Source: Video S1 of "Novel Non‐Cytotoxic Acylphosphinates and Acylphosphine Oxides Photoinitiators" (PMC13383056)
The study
The authors make light-activated compounds that start polymerization and compare them with the commercial photoinitiator TPO. As one part, they film cultured mouse C3H10 T1/2 mesenchymal stem cells exposed to either TPO or a new compound, TMO-DOPO, each at 50 µM.

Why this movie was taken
The text assigns Videos S1 and S2 to the TPO-treated group; the file has no caption of its own, and how S1 differs from S2 is not stated. Imaging is label-free holographic phase microscopy (HoloMonitor M4), with no fluorescent marker. Single panel; grey level follows the scale at left, from 0 (black) to 9.4 µm (white), so brighter means optically thicker. Scale bar at top, 0 to 300 µm. The printed clock runs from 0:00 to 20:00 hrs over 41 frames, about 30 min apart if evenly spaced (the text gives 18 h of monitoring).

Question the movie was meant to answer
How do the shape, movement and number of the cells behave over time in the presence of TPO?

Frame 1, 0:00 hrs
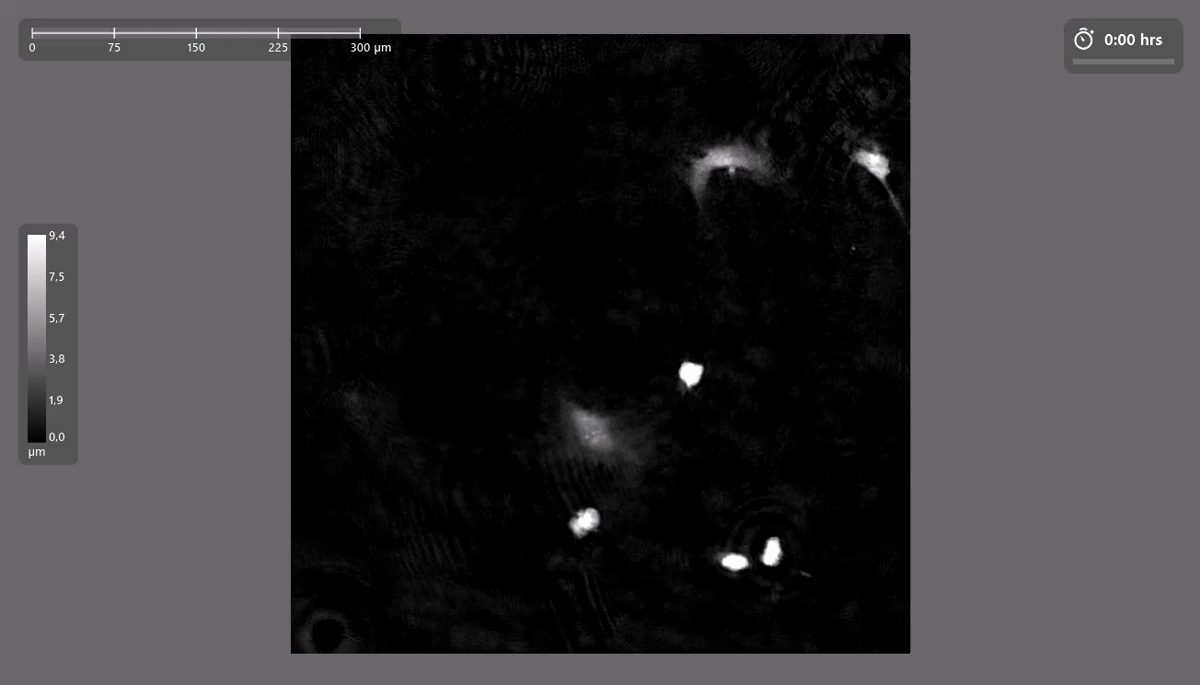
Mouse C3H10 T1/2 mesenchymal cells normally live stuck down and spread. Integrin adhesions grip the substrate, actin polymerization pushes out thin lamellae, and myosin contraction pulls the rear along. Phase contrast here comes from the cell's own mass: a spread cell is optically thin and dim, while a rounded one is thick and bright. The experiment asks whether 50 µM TPO disturbs this cycle of spreading, crawling and dividing. TPO splits into radicals under near-UV to violet light, but this type of microscope typically images with a red laser that TPO should hardly absorb, so any toxicity would probably come largely from the intact molecule.

The culture is sparse, about seven cells, and already mixed. Three are attached and spread: a crescent-shaped cell about 80 µm across, whose arched edge and concave opposite side suggest a migrating front and rear, with a small dense round body at the concave edge; a cell at the field edge with a long, thin process, perhaps a retraction tail; and a very flat cell, with faint lamella around a thicker central region, probably the nucleus. Four others are compact, roughly 20–30 µm, with parts at the top of the thickness scale, including a close pair. They could be newly seeded, mitotic or recently divided, or detaching under stress; a single frame cannot separate these.

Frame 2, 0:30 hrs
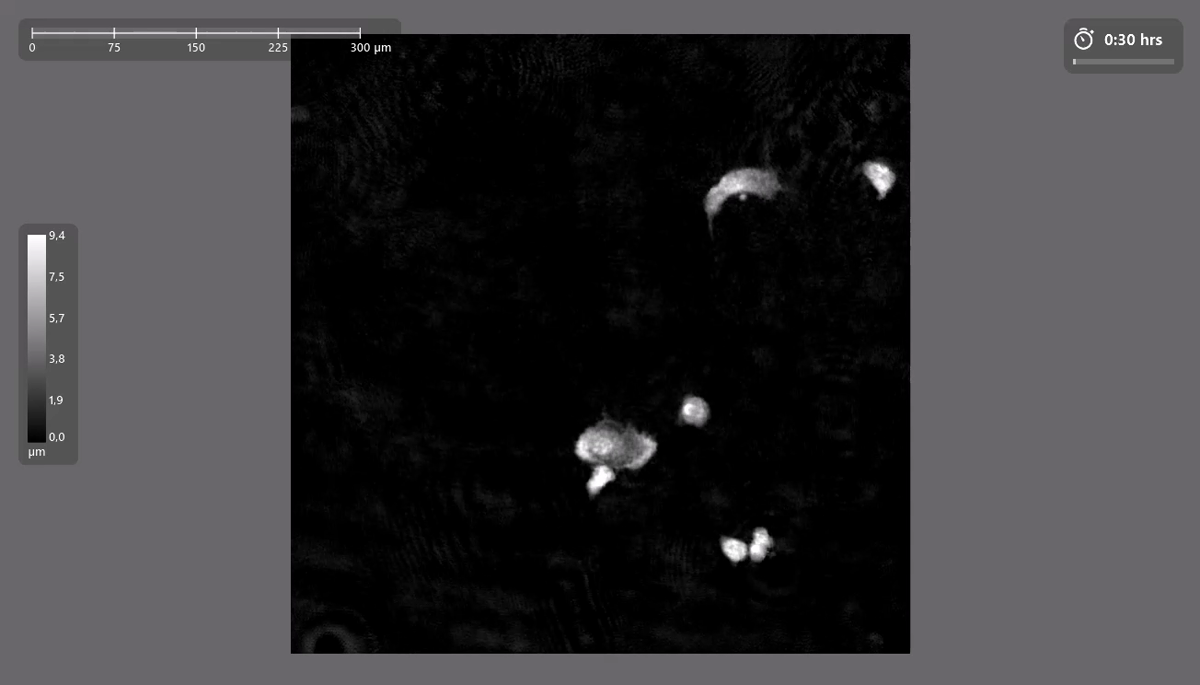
The attached cells are pulling in, while the compact ones stay mobile. The flattest cell now has thicker margins and a sharp outline with fine hairs along one side, possibly retraction fibres, as if actomyosin contraction were gathering its thin lamella. The field-edge cell has lost its long process, consistent with a tail releasing its adhesions. The crescent cell is denser and its faint outer skirt is gone. Its arched edge has shifted about 25 µm toward its concave side, but the flat and field-edge cells shift about 15–17 µm the same way, so most of this is the field moving. The remainder, under 10 µm, fits withdrawal and gives no support to my idea that the arch was an advancing front. A change in hologram focus or baseline could account for part of the sharpening, but not the lost tail.

A compact cell, probably the one that lay below the flat cell, now touches it after about 40 µm of displacement against the direction of the shared shift, too fast for typical crawling, so loose attachment is likely. The close pair has come into contact, also moving against that shift. The solitary round cell is slightly broader and thinner, from spreading, softening or loss of material. Cell number appears unchanged, and without a control these responses cannot be assigned to TPO.

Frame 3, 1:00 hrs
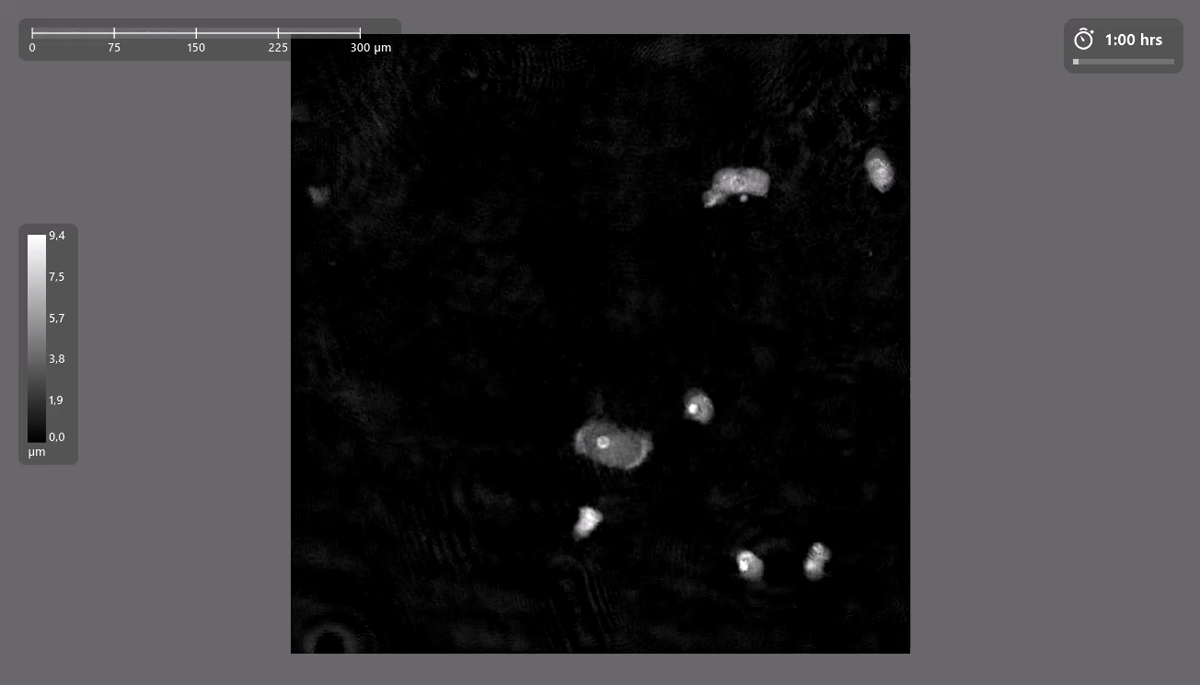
The larger cells are losing optical thickness without spreading wider, which is not what simple contraction would do. The flattest cell keeps nearly the same footprint, about 73 µm long, yet its thick margins have faded to a dim, even body with a thin rim and a dense round spot about 11 µm across. Its optical thickness summed over the whole cell falls by roughly a third in half an hour, and the crescent, field-edge and solitary cells each lose about a fifth. Water entry alone would dilute a cell without lowering this sum, which follows dry mass, so leakage of cytoplasm through a damaged membrane is the better explanation. In other cells a steep mass drop marks membrane rupture or fragmentation (PMC6994697). The spot could be a condensed nucleus, though vacuoles or dense organelles are possible, and a refocused hologram or dim material lost below the black level may add to the fall. My earlier reading that the flat cell was gathering in is therefore weakened.

The solitary cell and one of the close pair also show a bright spot in a dimmer body. The crescent cell has lost its tapered tail and become blocky, so retraction there is clearer. The compact cell has left the flat cell by about 40 µm, and the pair has widened to about 60 µm between centres, supporting loose attachment, with drifting more likely than crawling. No division is visible.

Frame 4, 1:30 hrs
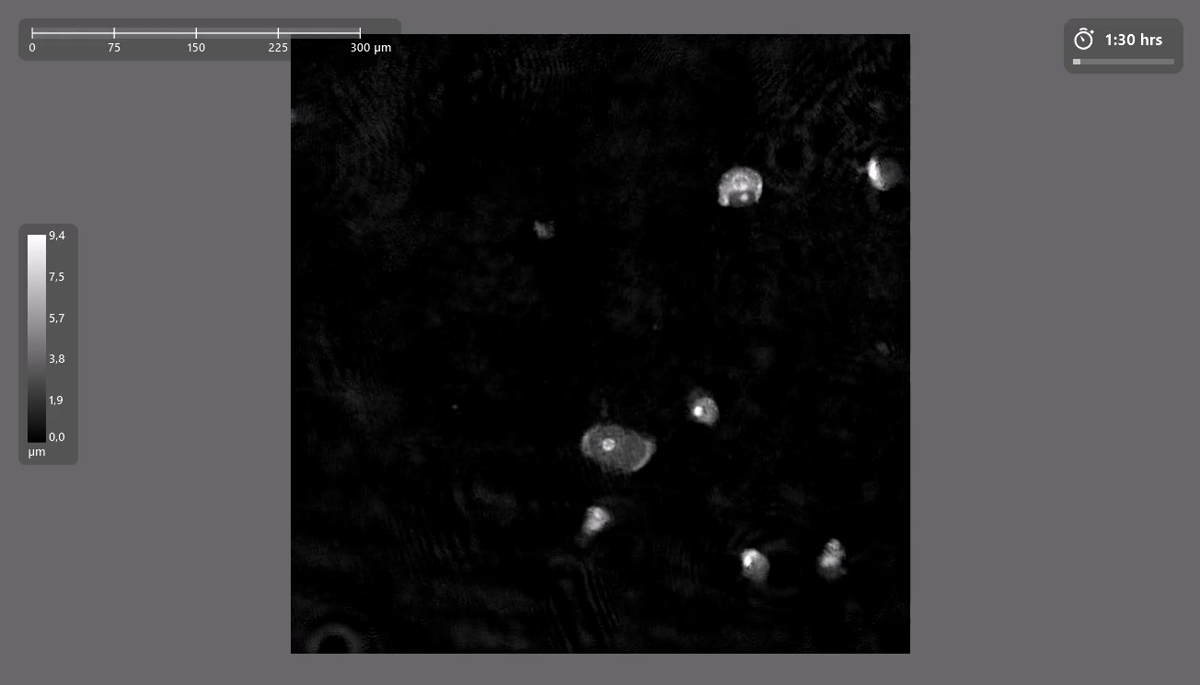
Two more of the formerly spread cells are now splitting into dense and watery parts, the pattern I suspected in the flattest cell. The former crescent cell has rounded from about 65 to 45 µm, and a dim lobe now fills its concave side, so its change is more than simple retraction. The dense spot in that lobe is not new: a small round body has sat at the concave edge since 0:00, and the lobe now surrounds it. A ring-like structure in the denser part looks more like the nucleus. The field-edge cell, fairly even before, has a dense cap beside a dim dome. Large blebs would explain both: the membrane lifts off a weakened actin cortex and fills with dilute fluid, probably as volume control or membrane integrity fails. Lysis is not shown.

The flattest cell keeps its dim body, rim and dense spot and grows dimmer still, so a one-frame focus error is less likely there. The neighbouring compact cell has thinned and gained a faint trailing fringe, perhaps shed material or a bleb. The pair is now about 70 µm apart. A dim fragment about 15 µm across, at the far side of the field at 1:00, seems to have travelled about 200 µm, so the medium is probably flowing past the attached cells. I see no division or renewed spreading; whether TPO is the cause remains unproven.

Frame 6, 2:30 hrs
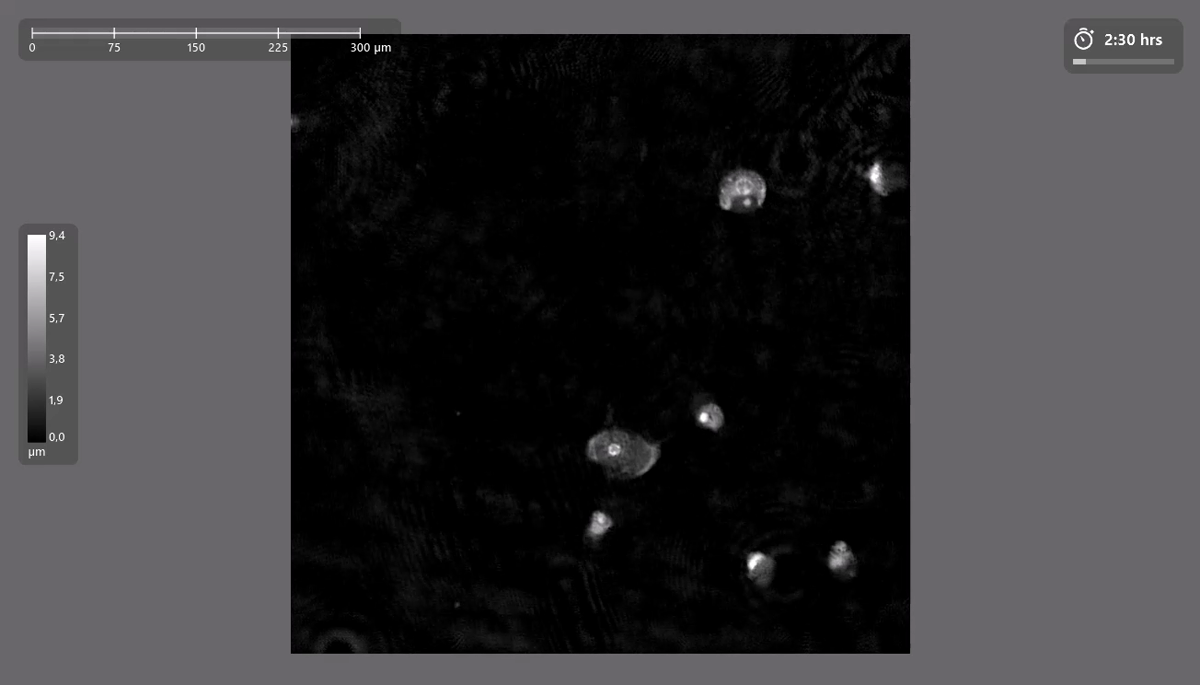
The cells have almost stopped changing: over an hour none crawls, respreads or divides. Nearly all seven shift together by about 5 µm, which is stage or field drift, and the pair separates by only a few micrometres more. The dim fragment that crossed the field by 1:30 apparently travels another 170 µm or so along the same line by 2:00 and is gone by 2:30, so the medium is still flowing. The compact cells that moved tens of micrometres earlier now hold their places in it, so they are probably tethered or settled rather than freely floating.

The former crescent cell still changes slowly. Its dim lobe now bulges, so the cell is nearly circular, about 42 µm across, fitting continued filling of a large bleb. The flattest cell keeps its pale body and dense spot but dims by roughly another tenth, a loss much slower than before, and the field-edge cell keeps its cap and dome. Such stable dense and dilute regions suggest that actin-driven shape change has failed, perhaps after membrane damage or energy loss. These cells are probably dying or dead, but without a viability dye deep arrest remains possible.

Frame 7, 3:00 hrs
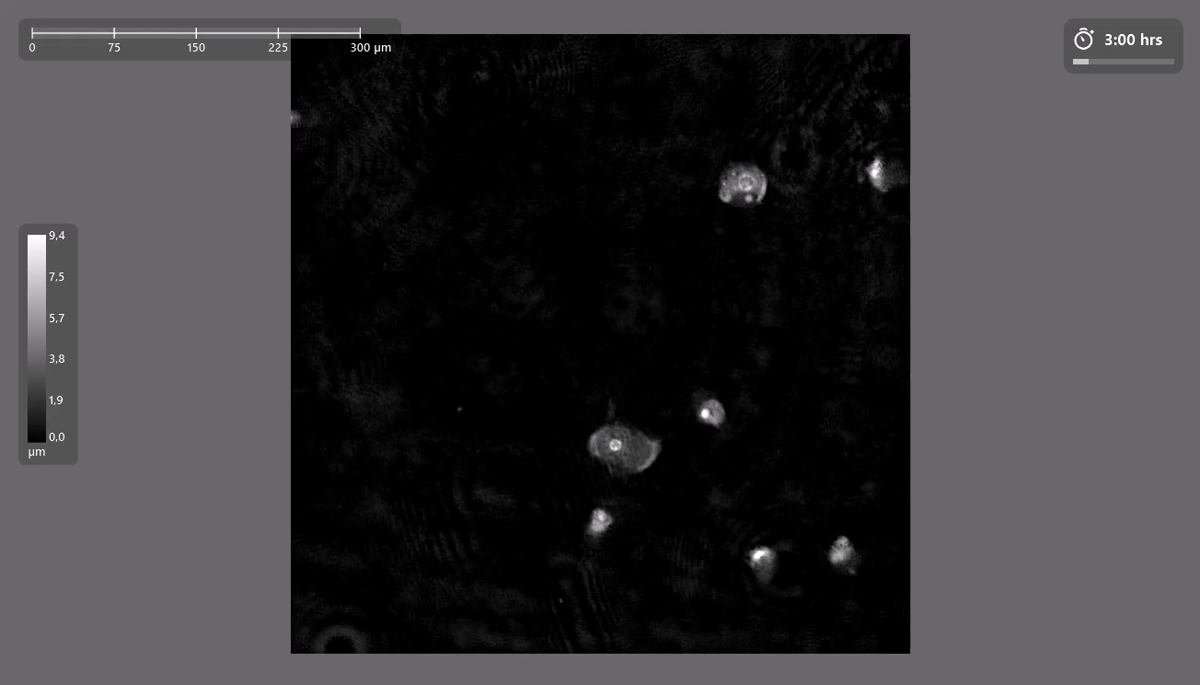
The cells remain in the stalled state: none crawls, respreads or divides, and their common displacement of about 5 µm is again field drift. The flattest cell keeps its footprint, thin rim, dense spot and faint strand to the substrate, so the strand is probably a passive remnant of old adhesion rather than a growing protrusion. The former crescent cell stays about 42 µm across, so the filling of its suspected bleb has slowed or stopped, as expected if pressure and water flow have nearly balanced.

The clearest change is in the left-hand cell of the pair. Its dense cap has moved from its side toward its upper edge, while the dilute part now lies below. A loosely held cell rolling in place would explain this, though internal redistribution could too. That qualifies my earlier view of settled cells: holding position need not mean firm adhesion. Death is still likely but unproven, as is TPO as its cause.

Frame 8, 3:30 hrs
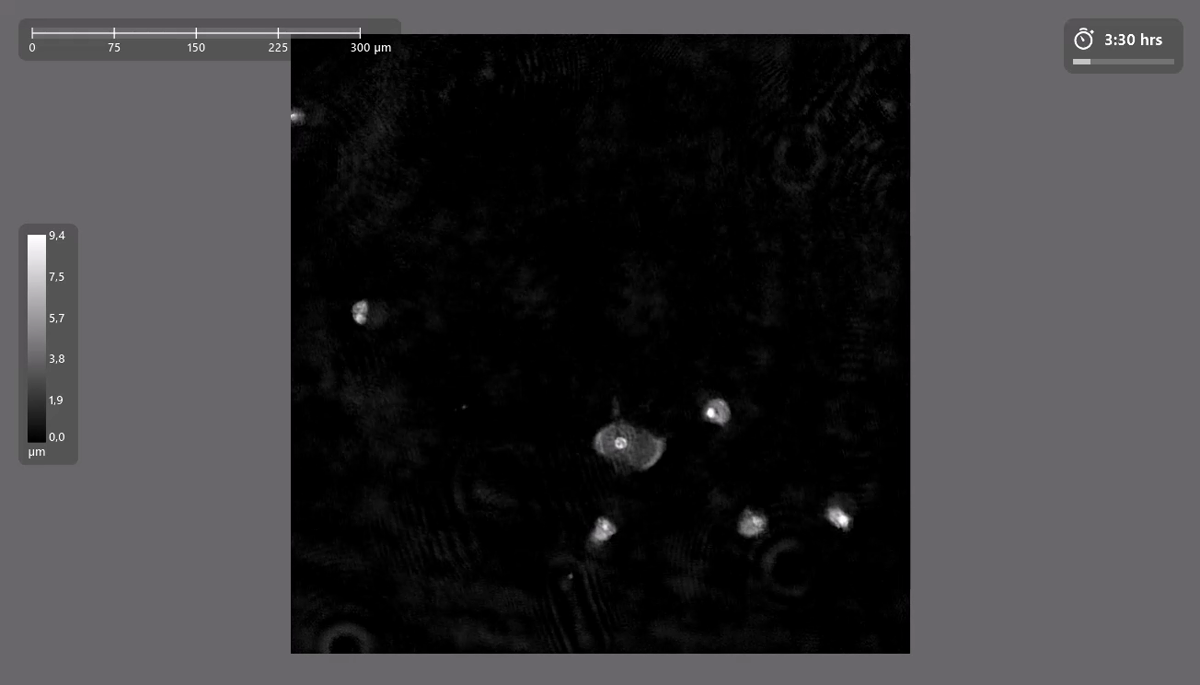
Cells are now losing their hold on the dish. The former crescent cell, about 42 µm across and stationary at 3:00, has vanished, as has the field-edge cell, with no visible ghost or debris. Both probably detached and floated away or out of focus, as expected once adhesions fail; complete lysis is possible but would more likely leave remnants. A compact cell with a dim lobe has appeared on the far side of the field. It is probably a drifting cell, but I cannot tell its origin, so the changed count reflects neither division nor proven death.

The pair has moved together by about 35 µm in nearly the same direction, while the flattest and solitary cells shift only about 5 µm, so this is neither crawling nor stage drift. The pair's path lies roughly across the line the drifting fragment took at 1:00–2:00, and the flat cell's compact neighbour moves about 10 µm the opposite way to the pair. Steady flow in one direction would not do this; a brief local swirl or jolt of the medium is more likely. The pair's internal dense regions have rearranged, consistent with rolling. The flattest cell keeps its pale body and strand, so residual adhesion probably anchors it. My earlier suggestion that the compact cells were tethered or settled does not hold for this pair.

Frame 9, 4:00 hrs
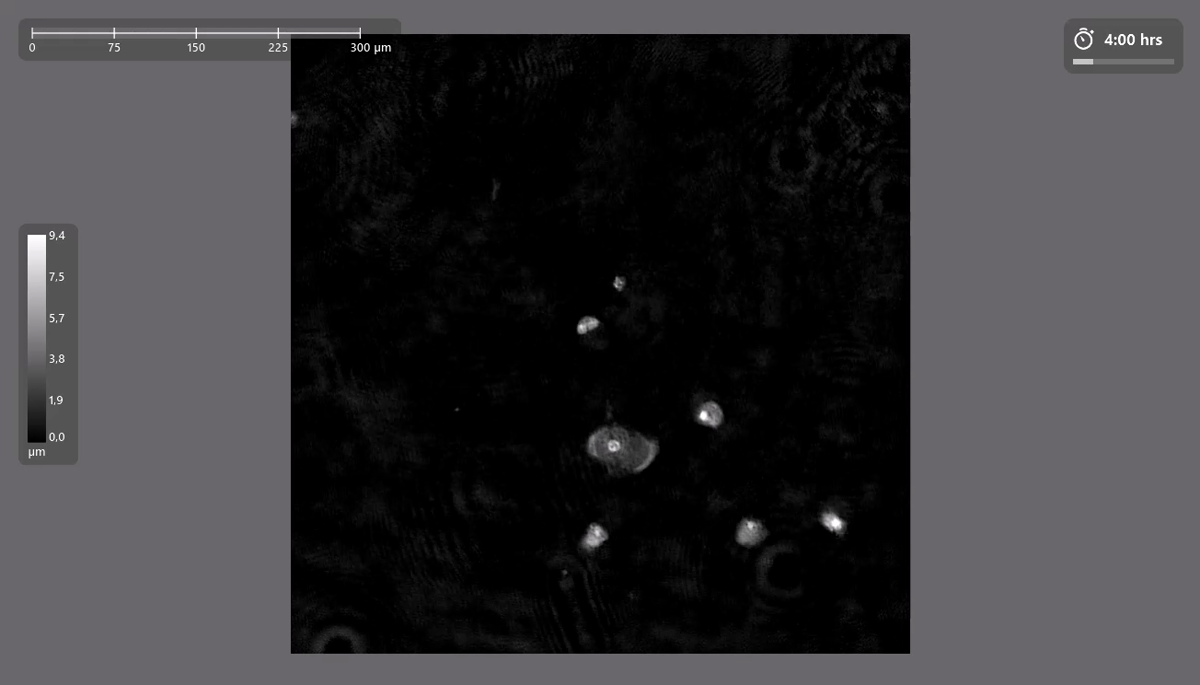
Cells that have lost their adhesions are being carried across the dish, while those with some remaining grip stay put. The compact cell with the dim lobe that appeared at 3:30 now seems to lie about 200 µm further in, above the flattest cell. That is roughly 7 µm/min, well beyond typical mesenchymal crawling, so it is probably drifting, though a similar-looking cell could have replaced it. The dim lobe has turned from beside the dense cap to below it, as in a rolling cell. Its persistence through such travel supports a membrane-bound bleb rather than loose material.

A granular body about 10 µm across has arrived nearby, probably a cell fragment or shrunken cell rather than a daughter, since no division is seen.

The flattest cell and its neighbour share only the 5–7 µm field drift. The pair moves little more than this, so its earlier 35 µm displacement was a brief episode, and these cells may have caught on the substrate again. None respreads.

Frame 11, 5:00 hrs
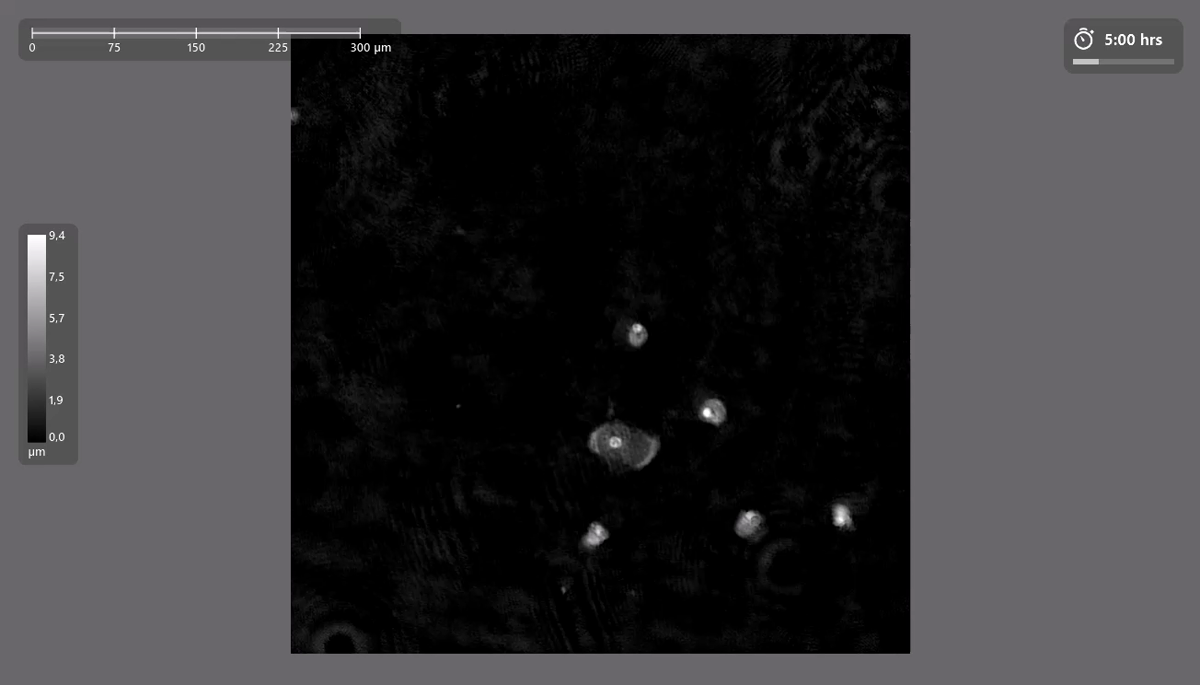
The drifting cell is losing speed and seems to be catching on the dish, without any sign of active spreading. After its roughly 200 µm run it covers only about 35 µm in the first half hour and about 10 µm in the second. That pace is now within crawling range, but it extends no lamella. Its dim lobe has swung from below the dense body to its side, so rolling followed by weak, passive contact is more likely. The medium was probably still moving: a granular body resembling the earlier fragment appears about 230 µm farther along the same direction at 4:30, then is gone by 5:00.

The flattest cell keeps its footprint, dense spot and strand, moving only with the field drift of about 3 µm. The pair widens from about 77 to 86 µm, and its right-hand cell turns its long axis upright, so that cell at least remains loosely held. No cell divides or respreads. The arrest persists, but death and a role for TPO remain unproven.

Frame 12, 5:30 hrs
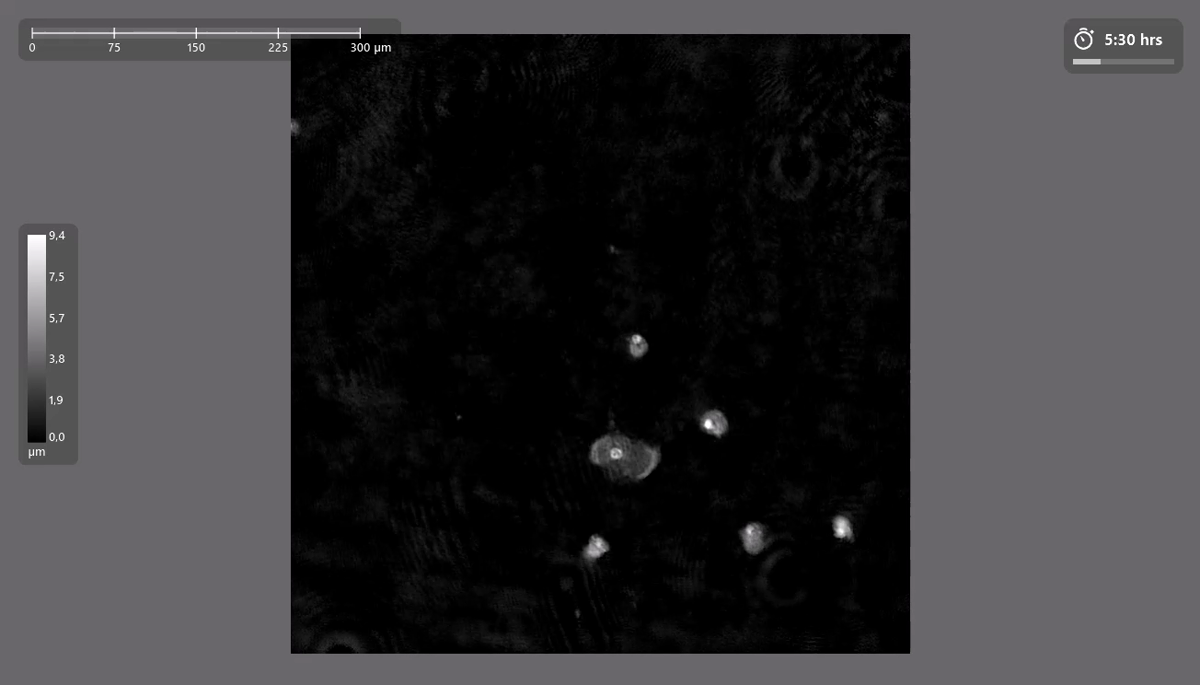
The cells stay arrested, and the drifting cell now appears to have been caught by the dish. All of them shift about 10 µm in the same direction, as does a small speck lying apart from them, so this is field drift rather than migration. Relative to the flattest cell, the former drifter barely moves, and its dense spot and faint side lobe keep their orientation. That supports passive contact at 5:00, since it still spreads no lamella.

The left-hand cell of the pair is the exception. It moves only about 3–4 µm beyond the shared drift, but becomes longer along one axis, with its dense region off to the upper side and a duller body below. Rolling on a weak attachment probably explains this better than active reshaping. The gap to its partner narrows slightly, from about 86 to 83 µm, so the pair's earlier separation was not steady.

The flattest cell keeps its rim, dense spot and strand. No cell divides or respreads, and death remains likely but unproven.

